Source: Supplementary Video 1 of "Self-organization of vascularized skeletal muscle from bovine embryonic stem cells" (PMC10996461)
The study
The authors treat bovine embryonic stem cells stepwise with signalling factors, first towards presomitic mesoderm and then with a skeletal muscle-inducing medium without serum, and examine which cells and tissue structures form in flat and 3D cultures. The work is aimed at cultured beef.

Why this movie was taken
It is a functional test of the flat muscle-induction culture at day 18. Cells are loaded with the calcium dye Fluo-8 (yellow, brighter when intracellular calcium is higher). Left panel: control, no drug. Right panel: 10 µM curare, an acetylcholine receptor blocker used to inhibit neuromuscular junctions. White circles and ovals, three per panel, mark regions of interest for intensity measurement. The panels look like roughly the same field, but the text does not say so directly. Recorded every 100 ms on a Leica Thunder widefield imager; the time stamp is min:sec and runs from 00:00 to 01:59. No scale bar is shown in the frames.

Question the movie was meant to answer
How does intracellular calcium behave over time in these cultures, and does curare make any difference?

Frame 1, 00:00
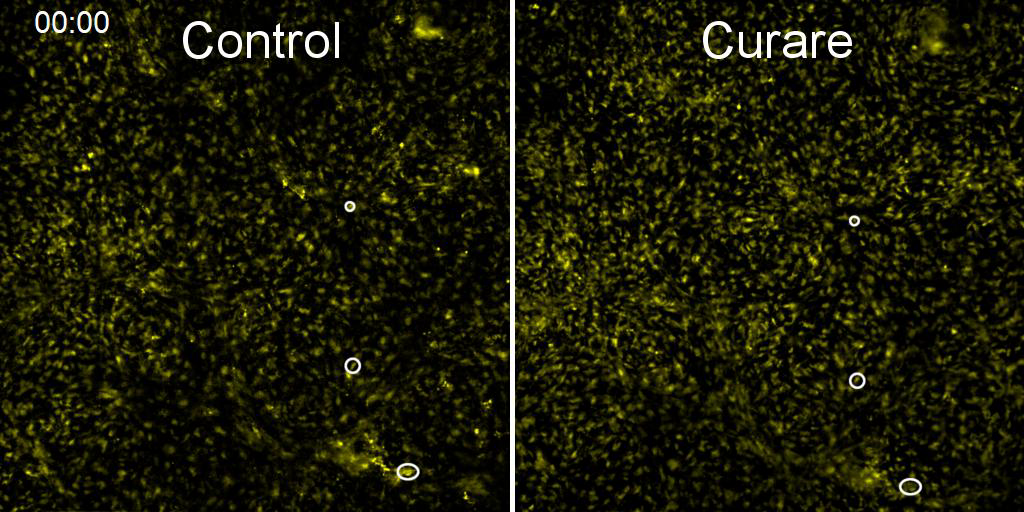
This is a dense bovine culture in which embryonic stem cells, steered through presomitic mesoderm, should by day 18 include skeletal muscle cells and possibly neurons that contact them. In mature muscle, acetylcholine from a motor nerve opens nicotinic receptors, the membrane depolarises, voltage sensors in the membrane trigger ryanodine receptors, and the sarcoplasmic reticulum releases calcium that drives contraction; SERCA pumps then take it back up. Fluo-8 reports that calcium. Curare competes with acetylcholine at the receptor, so it should silence activity driven by nerve-like input but spare calcium release that muscle cells generate themselves, which immature muscle is known to do.

At this instant most cells in both panels sit at a low, fairly even Fluo-8 level, consistent with resting calcium, as a packed sheet of small oval to short spindle-shaped cells. A few cells and clumps are brighter, and the control has more of these bright spots. One frame cannot tell high calcium from heavy dye loading, thicker tissue or dying cells. Long myotubes are not obvious at this scale. Matching clumps near the upper and lower edges suggest both panels show one slightly shifted field, probably before and after the drug. Whether any cell is active must come from changes over time.

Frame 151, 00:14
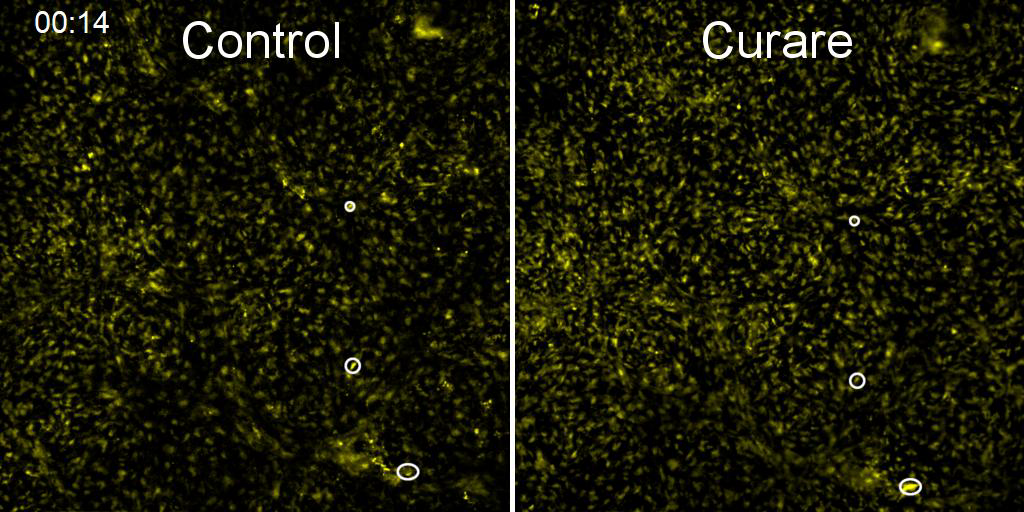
Single cells are releasing calcium on their own schedules, while most of the sheet stays at rest. In the control, the lowest marked cell flares in the first second and again at 00:07, settling within about two seconds each time. The flares also light fine processes and two spots about two body lengths away beside the clump, so this is one branched cell or a few coupled ones. The upper cell climbs over about four seconds from 00:08, while the middle one jumps almost at once near 00:14; no wave links them. A bright cluster near the outer edge fades, so part of its brightness was probably raised calcium.

Under curare, the lowest marked cell wakes at 00:09 and fires four spikes one to two seconds apart by 00:14, so its activity is a burst and not one long release. The marked regions are offset consistently between panels, so this is probably the same cell. If the block is effective, its firing does not require nicotinic input. The other two stay quiet, but 14 seconds is too short to call that inhibition.

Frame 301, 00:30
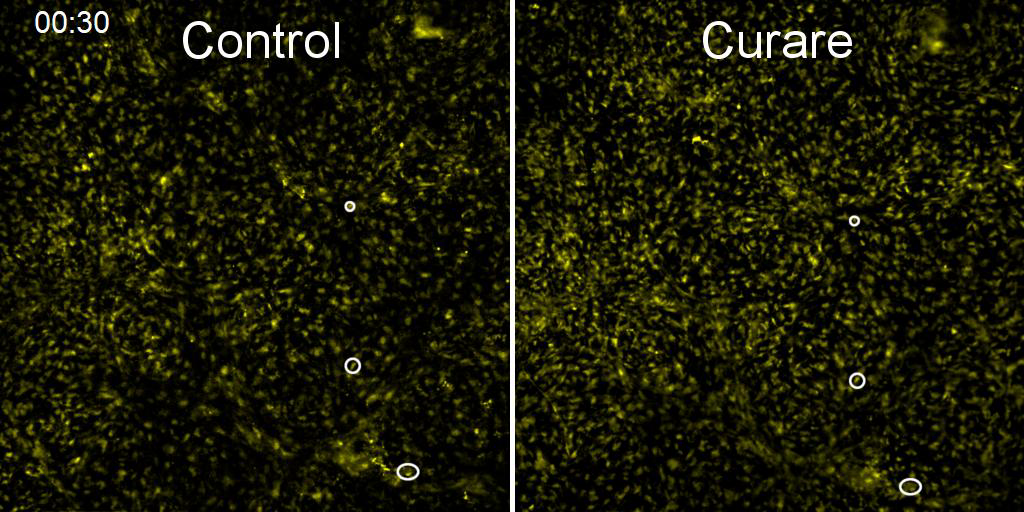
Calcium activity differs in tempo from cell to cell, and it still arises in scattered single cells and not as a wave across the sheet. The control's lowest marked cell is the fast type: a burst of three peaks from 00:15 to 00:19, then flares near 00:23 and 00:28, clearing in one to two seconds after the last spike. The middle cell falls by half in about three seconds and is near rest by 00:25, while the upper cell takes until about 00:30. Such different decay speeds suggest different cell types or release routes, not one shared pump rate. Under curare, the lowest cell ends its burst at 00:15, is near rest by about 00:19 and then falls silent.

The slow type stays high. An unmarked cell under curare lights near 00:18 and is still bright at 00:30, and one in the control climbs from about 00:20. Such plateaus fit prolonged IP3-driven release with calcium entry, possibly in non-muscle cells, or overload in a stressed cell. Curare therefore has not abolished calcium rises. The upper and middle marked cells do not flare with the drug, hinting at a cell-specific effect, though spontaneous pauses remain possible.

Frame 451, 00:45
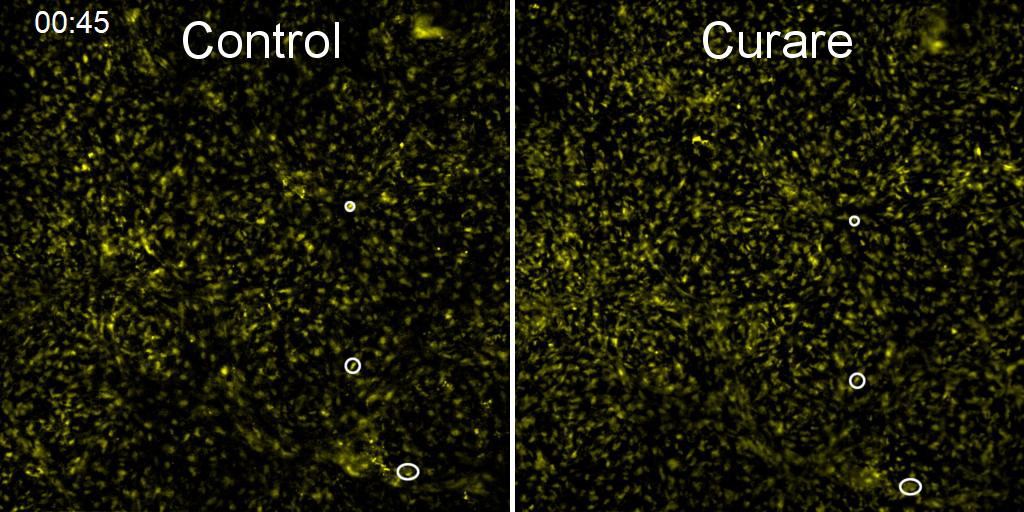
The control's marked cells are firing repeatedly, each recovering enough to release calcium again. The lowest flares near 00:32 and again at 00:36 to 00:39, still together with its two distant partner spots. The upper and middle cells start within about a second of each other near 00:38; the upper climbs slowly to a peak at 00:43, while the middle jumps and has largely recovered by 00:45. Shared input could explain the close start, but their earlier rises began about five seconds apart, so chance is as likely.

Elsewhere in the control, a slender, elongated cell that has brightened gradually since the start reaches its peak near 00:40, a rise too slow for a twitch or a single spike. Its shape is compatible with a young muscle cell or a neuron.

Under curare, the lowest marked cell shows only two faint bumps, near 00:32 and 00:38, and the other two do not flare. Having burst earlier in the drug, the lowest cell may simply be in a long pause. Unmarked cells near the outer edge light up from about 00:42, so other cells probably use a curare-insensitive route.

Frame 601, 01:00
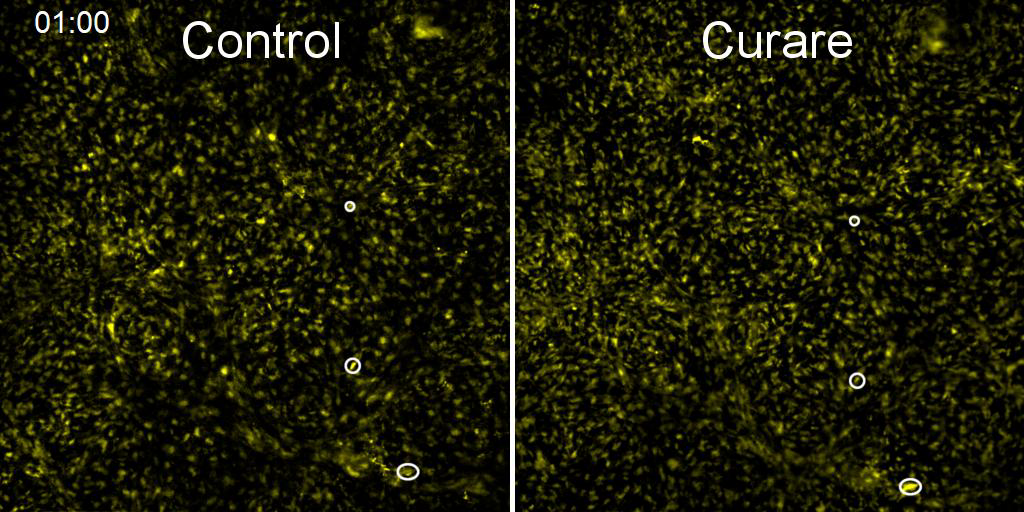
The lowest marked cell under curare ends its pause with a single flare at 00:54 and starts a burst at 00:59, so its release machinery works with the drug present. Residual receptor activation, since curare is competitive, or the cell's own excitability could drive it. The other two curare cells do not flare.

In the control, the lowest cell flares at about 00:46, 00:51, 00:55 and 00:59, recovering between flares, so its stores are far from exhausted. The middle cell steps up at 00:52, jumps at 00:55 and again near 00:59 without returning to rest, so new releases are stacking on unfinished recovery. The upper cell only declines, which weakens the idea of shared input.

A slower change has begun across the control: many cells left of centre now raise their Fluo-8 signal together, while the far left margin dims slightly. The curare field changes much less. Among single cells, the slender one is subsiding and another bright one, up since about 00:52, stays high.

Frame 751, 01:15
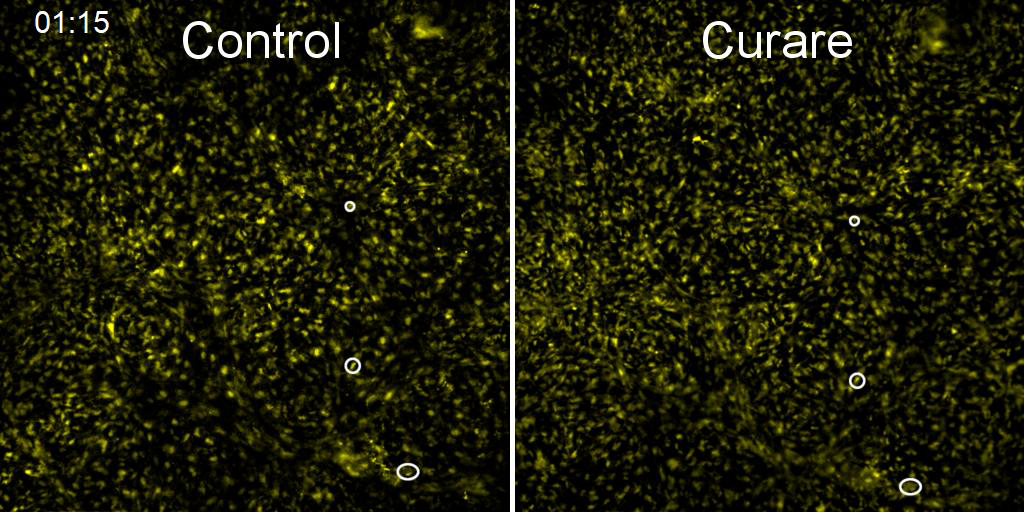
A collective rise in Fluo-8 signal is spreading through the control sheet: by 01:15 the upper central cells are roughly half as bright again as at the start, and cells further right are following. Each cell climbs over about half a minute and neighbours start at different times, far slower than a spike. A diffusible signal such as ATP, or gap-junction coupling, could recruit cells this way, though nothing here reports either.

Under curare, the lowest marked cell keeps spiking to 01:02, fires again at 01:04 and, after a slow tail, at 01:10. Its single flares fall most of the way within about 1.2 seconds, so the drawn-out signal after 01:00 comes mainly from repeated release and not from slow uptake. The other two marked cells show no flare.

In the control, the lowest cell pauses from 01:00, then fires a three-peak burst at 01:09 to 01:11. The middle cell declines, jumps again at 01:07 and then fades, so its plateau is built from stacked releases. The upper cell has sunk to rest, showing that long pauses also occur without curare.

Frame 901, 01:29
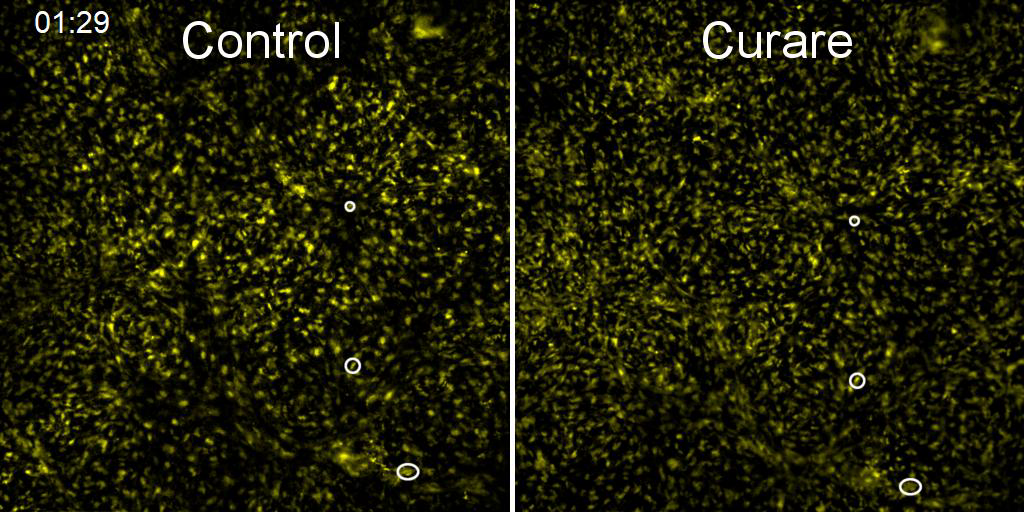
The collective rise reaches most of the control's central and upper sheet: the typical responding cell is halfway up at about 01:17, and by 01:29 these regions are about 70% brighter than at the start. The curare field gains only about a tenth. Cells rise at scattered times while their outlines stay equally sharp, so a simple focus shift fits poorly and slow calcium signalling becomes more plausible. The far left margin dims, however, and one recording cannot credit curare with preventing the rise.

The lowest marked cell under curare fires once, at 01:20. A cell at the lower edge of the field fires at 01:15, 01:23 and 01:26, independently of it. It lies where one of the partner spots sits in the control, and there the spot lights with every flare of the marked cell, including those at 01:19 and 01:28. If the alignment is right, curare has uncoupled the two, as expected if a cholinergic contact links them; spontaneous drift in a small circuit is the alternative.

The curare middle cell brightens slowly without a flare, so it is not wholly static; the upper one stays flat.

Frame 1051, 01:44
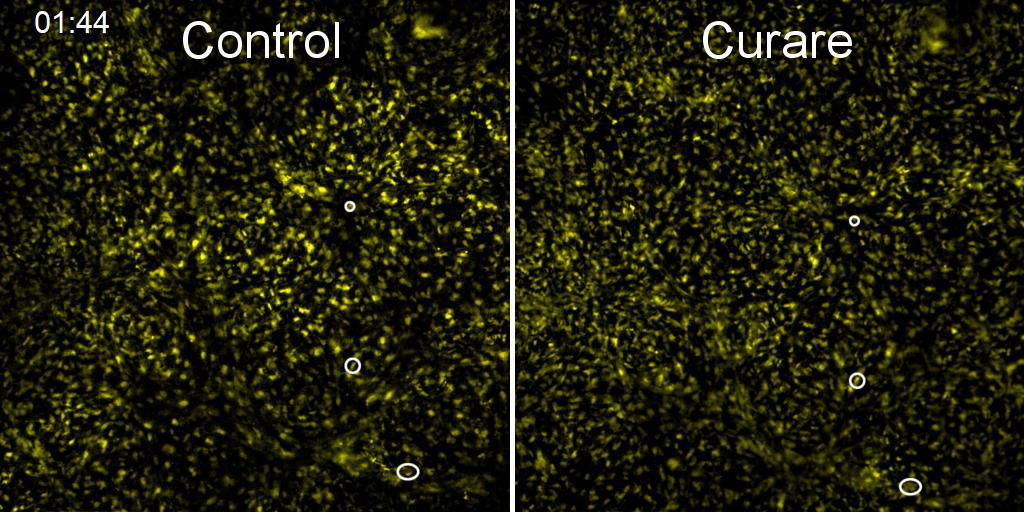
The lowest marked cell under curare fires again at 01:31 to 01:32, about eleven seconds after its last flare, shows one faint bump near 01:35 and then goes silent. Its pauses range from a few seconds to more than half a minute, so the drug leaves it excitable but irregular. The other two marked cells do not flare.

In the control, the lowest cell ends a double flare near 01:31 and fires another from 01:39 to 01:41, each time with its partner spots beside the clump. Pauses of seven or eight seconds therefore occur without the drug too. The upper and middle cells stay largely quiet.

The collective rise flattens: cells near the centre level off, some early responders already decline, and cells further right are still climbing. The cluster beside the upper marked cell keeps brightening while the clump near the lowest one dims. This cell-by-cell turnover, with outlines still sharp, fits slow calcium responses started at different times better than focus drift, although Fluo-8 alone cannot exclude changes in dye signal.

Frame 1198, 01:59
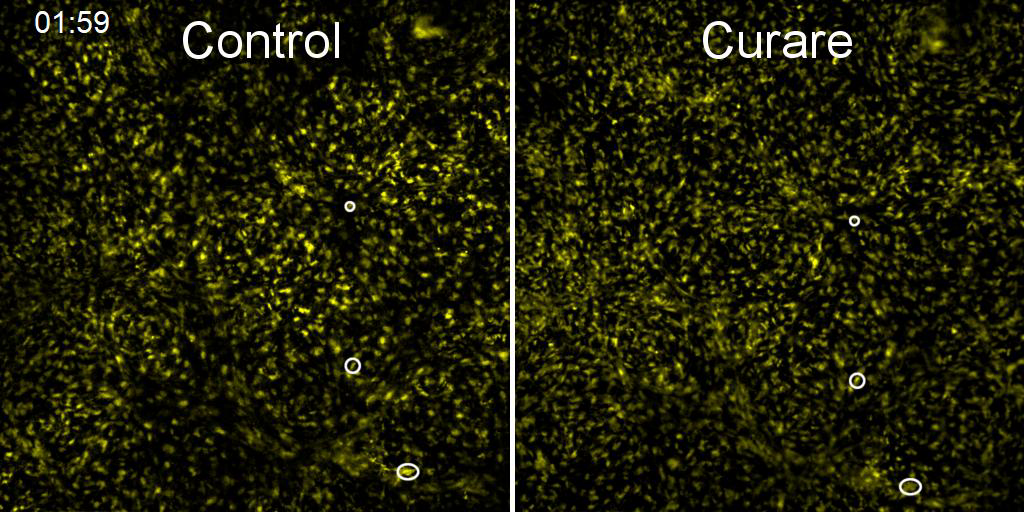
The control's lowest marked cell reaches its fastest rhythm, firing six times from 01:45, every two to four seconds, each time with its partner spots. Under curare, the same cell is silent until a burst of at least three spikes at 01:55 to 01:58, then settles by 01:59. Over two minutes that makes about 21 flares or bursts in the control against 10 with the drug, at similar peak brightness. Nicotinic input may therefore raise its firing rate and not its release per flare. The middle and upper marked cells show no sharp flare in either panel here; theirs came earlier, and only in the control.

In a human nerve-muscle culture, 10 µM curare stopped calcium activity in muscle but not in neurons (PMC10730704). By that yardstick this fast, branched, drug-resistant cell could be a neuron, although cultured muscle without neurons can also fire spontaneously (PMC5095645).

The control's collective rise begins to recede, most clearly in the upper sheet, as expected of a slow signal running down. The movie suggests partial, cell-specific inhibition; it does not by itself demonstrate neuromuscular junctions.

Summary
This bovine culture holds scattered, excitable cells within a mostly quiet sheet. In muscle, acetylcholine opens nicotinic receptors, depolarisation triggers calcium release from the sarcoplasmic reticulum, and SERCA refills it. Fluo-8 alone does not tell us which cells here are muscle.

In the control, the lowest marked cell produced about 21 flares or short bursts in two minutes, each clearing in seconds and each lighting fine processes and two spots beside the clump. The middle cell jumped near 00:14 and 00:38 and stacked releases from 00:52 to about 01:10; the upper rose slowly from 00:08 and 00:38. Under curare, the lowest cell fired about 10 flares or bursts, between 00:09 and 01:58, at similar brightness. The other two showed no sharp flare, although the middle one brightened slowly.

Some unmarked cells held slow plateaus in both conditions. From about 00:45, many control cells brightened gradually, half-way near 01:17, flattening by about 01:40 and receding slightly at the end. The curare field gained much less.

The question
Partly. Calcium rises and recovers cell by cell, and the marked cells are less active under curare: about half as many events in the lowest, and no sharp flares in the other two. Release is not abolished. Across the whole field, similarly small numbers of cells show fast rises in both panels (roughly a dozen against ten), so the drug did not silence the culture.

This fits a nicotinic contribution in some cells. The fields align, so the same cells were probably filmed twice, but three chosen regions, one recording per condition, spontaneous pauses, and no visible washout or vehicle control limit the claim. Order of recording, rundown or bleaching could contribute. The movie does not identify neurons, muscle or functional neuromuscular junctions.

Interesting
First, the lowest marked cell fires in step with two spots about two body lengths away in the control. Under curare neither follows its flares, and a cell at one matching position fires at its own times. One branched cell, electrical coupling or a cholinergic contact could explain the control; only the last predicts uncoupling by curare. Confidence is high for the co-firing, moderate for its loss because that cell lies at the field's edge, and low for the cause. Test with repeated washout, α-bungarotoxin and a gap-junction blocker.

Second, this cell still bursts in curare. In human cultures 10 µM curare silenced muscle but not neurons (PMC10730704), so it may be a neuron; spontaneously active muscle or incomplete block are alternatives. Confidence is low. Add tetrodotoxin, then stain the recorded cell for TUJ1 and muscle markers.

Third, control neighbours brighten together, each over about half a minute and at scattered times, with outlines staying sharp. This favours slow calcium signalling, such as ATP or gap-junction coupling, over focus drift, but confidence is only moderate. Test with a calcium-insensitive reference dye, then apyrase or carbenoxolone.

